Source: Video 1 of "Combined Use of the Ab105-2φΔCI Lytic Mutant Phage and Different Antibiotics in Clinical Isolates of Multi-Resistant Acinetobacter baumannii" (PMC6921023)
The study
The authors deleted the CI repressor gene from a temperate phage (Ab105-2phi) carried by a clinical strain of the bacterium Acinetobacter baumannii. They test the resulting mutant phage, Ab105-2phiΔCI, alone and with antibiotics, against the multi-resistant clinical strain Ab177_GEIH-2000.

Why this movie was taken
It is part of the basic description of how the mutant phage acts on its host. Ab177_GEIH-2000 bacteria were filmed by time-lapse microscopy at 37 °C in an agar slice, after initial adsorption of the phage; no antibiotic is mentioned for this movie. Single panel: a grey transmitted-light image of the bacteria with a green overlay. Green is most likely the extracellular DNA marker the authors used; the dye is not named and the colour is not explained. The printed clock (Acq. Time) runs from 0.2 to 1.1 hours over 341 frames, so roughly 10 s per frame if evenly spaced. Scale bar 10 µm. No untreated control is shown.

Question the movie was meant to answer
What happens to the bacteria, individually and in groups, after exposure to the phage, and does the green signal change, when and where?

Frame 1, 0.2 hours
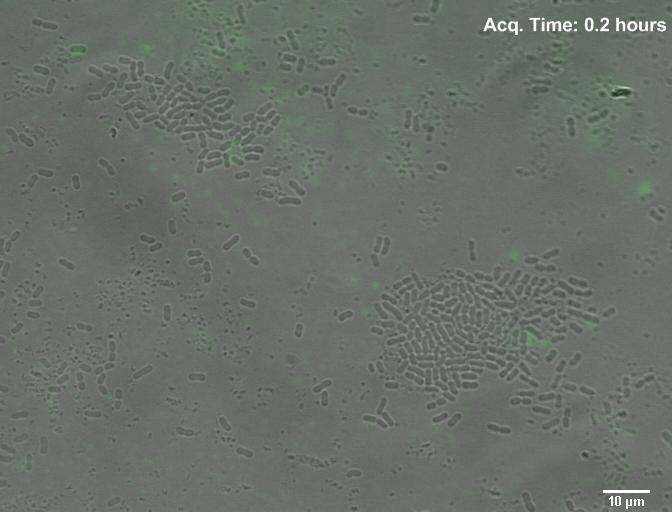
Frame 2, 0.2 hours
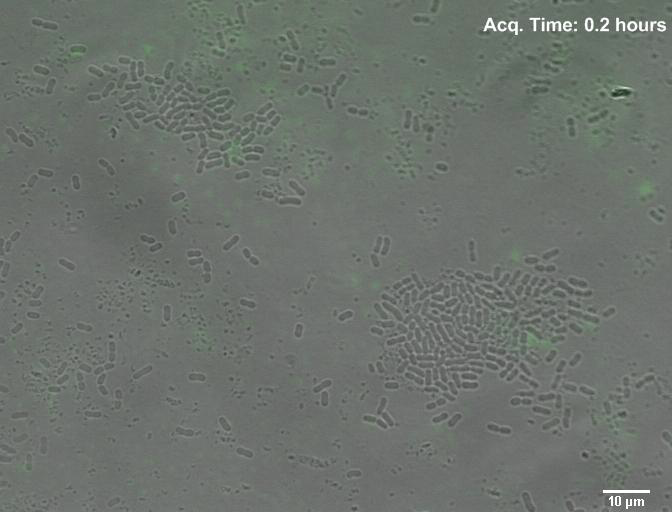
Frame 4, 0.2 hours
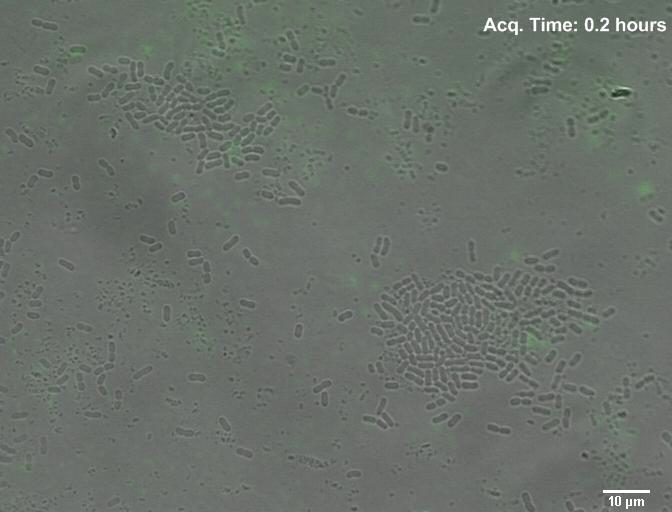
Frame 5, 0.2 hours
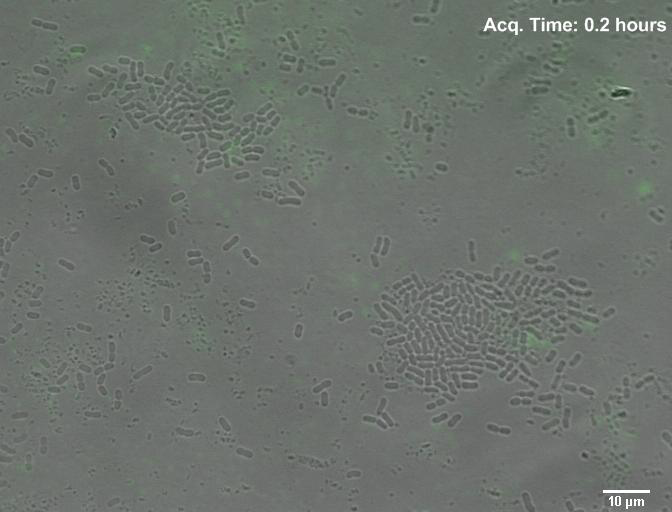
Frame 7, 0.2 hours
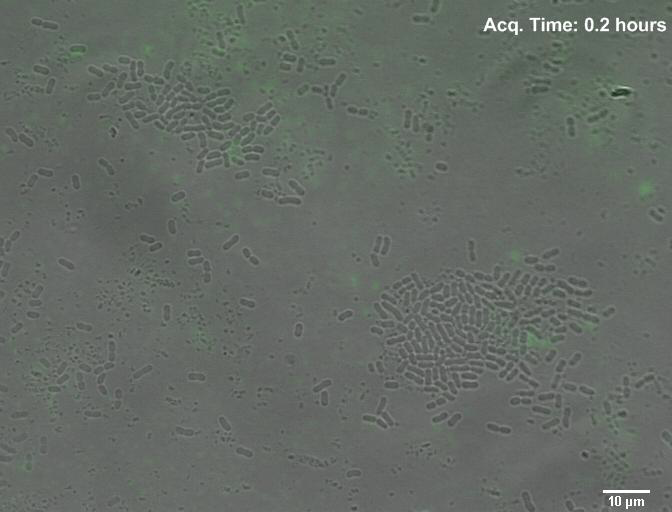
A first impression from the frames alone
Growing bacteria lyse while neighbouring non-growing short rods persist. Seen in frames (counts from the notes): of 21 isolated rods that lengthened by more than 15% early on, 17 were gone by the end. Of 18 that lengthened by 10% or less, 15 remained. Both kinds share the same agar, so growth state may predict lysis cell by cell. Established: many phages depend on active host metabolism to complete the lytic cycle. Inference: a dormant or slow subpopulation may survive even an obligately lytic mutant, a phage equivalent of antibiotic persistence. Poor adsorption, resistance or cells already dead at the start would give the same pattern.

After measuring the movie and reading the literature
Rods that grew burst; idle neighbours mostly remained
In one film of bacteria exposed to a bacteria-killing virus, 23 of 30 isolated rods or pairs that lengthened early burst within the hour while 23 of 26 idle neighbours did not, but 9 of those 23 idle survivors later grew, so many may be delayed rather than spared.

Not tested, because the paper has one movie: growth without phage, whether idle cells carry phage, whether static cells are alive, and what happens after 1.1 h. Everything below concerns 60 isolated rods or pairs outside the dense groups.

In the same agar, some rods lengthen from the start and then vanish abruptly, leaving a green cloud. Others sit still and remain intact. I measured growth before the first lysis and compared it with fate. Of rods growing more than 15%, 23 of 30 burst (15 of 16 above 30%); of those growing 10% or less, 3 of 26 did. The link holds in the first reader's open area (14/19 versus 2/18), with an automatic fate score, and under spatial resampling (AUC 0.88). Focus, position and neighbours do not explain it. Starting length does not predict fate, so "short" should be dropped.

The persistence reading is weaker. Nine of 23 early idle survivors later grew by more than 15%. Over the whole film 44 of the 60 crossed that mark, and 19 of these were still intact at the end. The lysis rate rises about tenfold after crossing, and 25 of 27 lyses follow it. Allowing for rods still intact, the median delay is near 31 minutes (hand estimate from the a check lists), similar to the phage's bulk latent period of 30 minutes. It is no fixed clock: seven intact rods outlasted it. The simplest account is staggered exit from lag, with lysis following growth; the mechanism is inferred.

Several cases count against a strict rule. Two rods lysed with essentially no growth; one rod grew by 60% and did not visibly burst; another grew about 19%, stalled and survived; and a thin dividing chain mostly survived while growing, possibly resistant cells or another organism. About 13 rods never grew and may be dormant, dead or without phage.

The source paper uses the video only to illustrate lysis; Figure 1 gives bulk curves, and no single-cell growth or survivors are scored. The nearest paper I opened found that lag and stationary E. coli lyse more slowly under T4 and that lag cells survive in isolation. Nongrowing cells escaping lysis and phages waiting in dormant hosts are also known. Pearl 2008, cited there for persisters lysing on return to growth, could not be opened. What remains new is this host and phage, counted cell by cell; I found no Acinetobacter example.

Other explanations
1) Idle rods adsorbed no or fewer phage: ~0.2. For: phage not imaged; MOI of the movie not given. Against: uninfected cells would be expected to grow, yet 15/16 of the fastest growers lysed; non-adsorption would have to be linked to idleness. Untested. 2) Static rods dead or non-viable from the start: ~0.1 as the whole account. For: 13 never grew. Against: 9/23 idle survivors later grew; static rods keep a bright halo and show no green (not proof of life). 3) Infection itself arrests growth (stalled or aborted infection): ~0.05; no infection label, so untested. 4) Growing cells burst without phage (pad or dye damage): ~0.03; no uninfected control, so not excluded. 5) Artefact of tracking, drift, focus or place: ~0.02; drift 4-5 px, no duplicate frames, flicker at frames 211-240 subtracted. Right-censoring affects all of these: slow growers had less time to burst.

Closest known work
Nearest opened: PMC10491631 (passages read), T4/E. coli single cells in a mother machine. Same: lag and stationary cells lyse more slowly than exponential ones, and lag cells more often survive in isolation. Differs: growth phases compared between populations, hourly images, other host and phage. It cites Pearl et al. 2008 for non-growing persisters whose phage lytic genes wait until growth resumes; that paper, the closest in idea, could not be opened (PMC2386839). PMC8509860 (passages read): nongrowing E. coli phenotype likened to persisters not lysed by phage. PMC10761892 (passages read): most phages hibernate in dormant Pseudomonas; Paride does not. PMC5014867 (passages read): T4 hibernation in stationary E. coli, lysis after refeeding. PMC5911998 (passages read): growth rate and T4 parameters; cites shorter latent period with faster growth. None found for Acinetobacter in two searches. Left as new: the host/phage pair and a within-field, cell-by-cell growth/fate count at ~10 s per frame.

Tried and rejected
First tracker timed out with no output and was rewritten. 'Short' rods as the protected class: rejected, starting length AUC 0.48. Spatial refuge or local lysis wave: neighbours do not share fate beyond chance. Focus/contrast as cause: not significant. Fixed growth-to-lysis clock: rejected as strict rule. Excluded: rod (37,291), tracking failed although by eye it grew and lysed; edge rods, debris, some touching rods that merged in tracking, and the thin dividing chain. Fates were scored after I had seen length output, so not blind; the automatic score covers this but disagrees for 3 rods. Cells inside the dense groups were not tested.

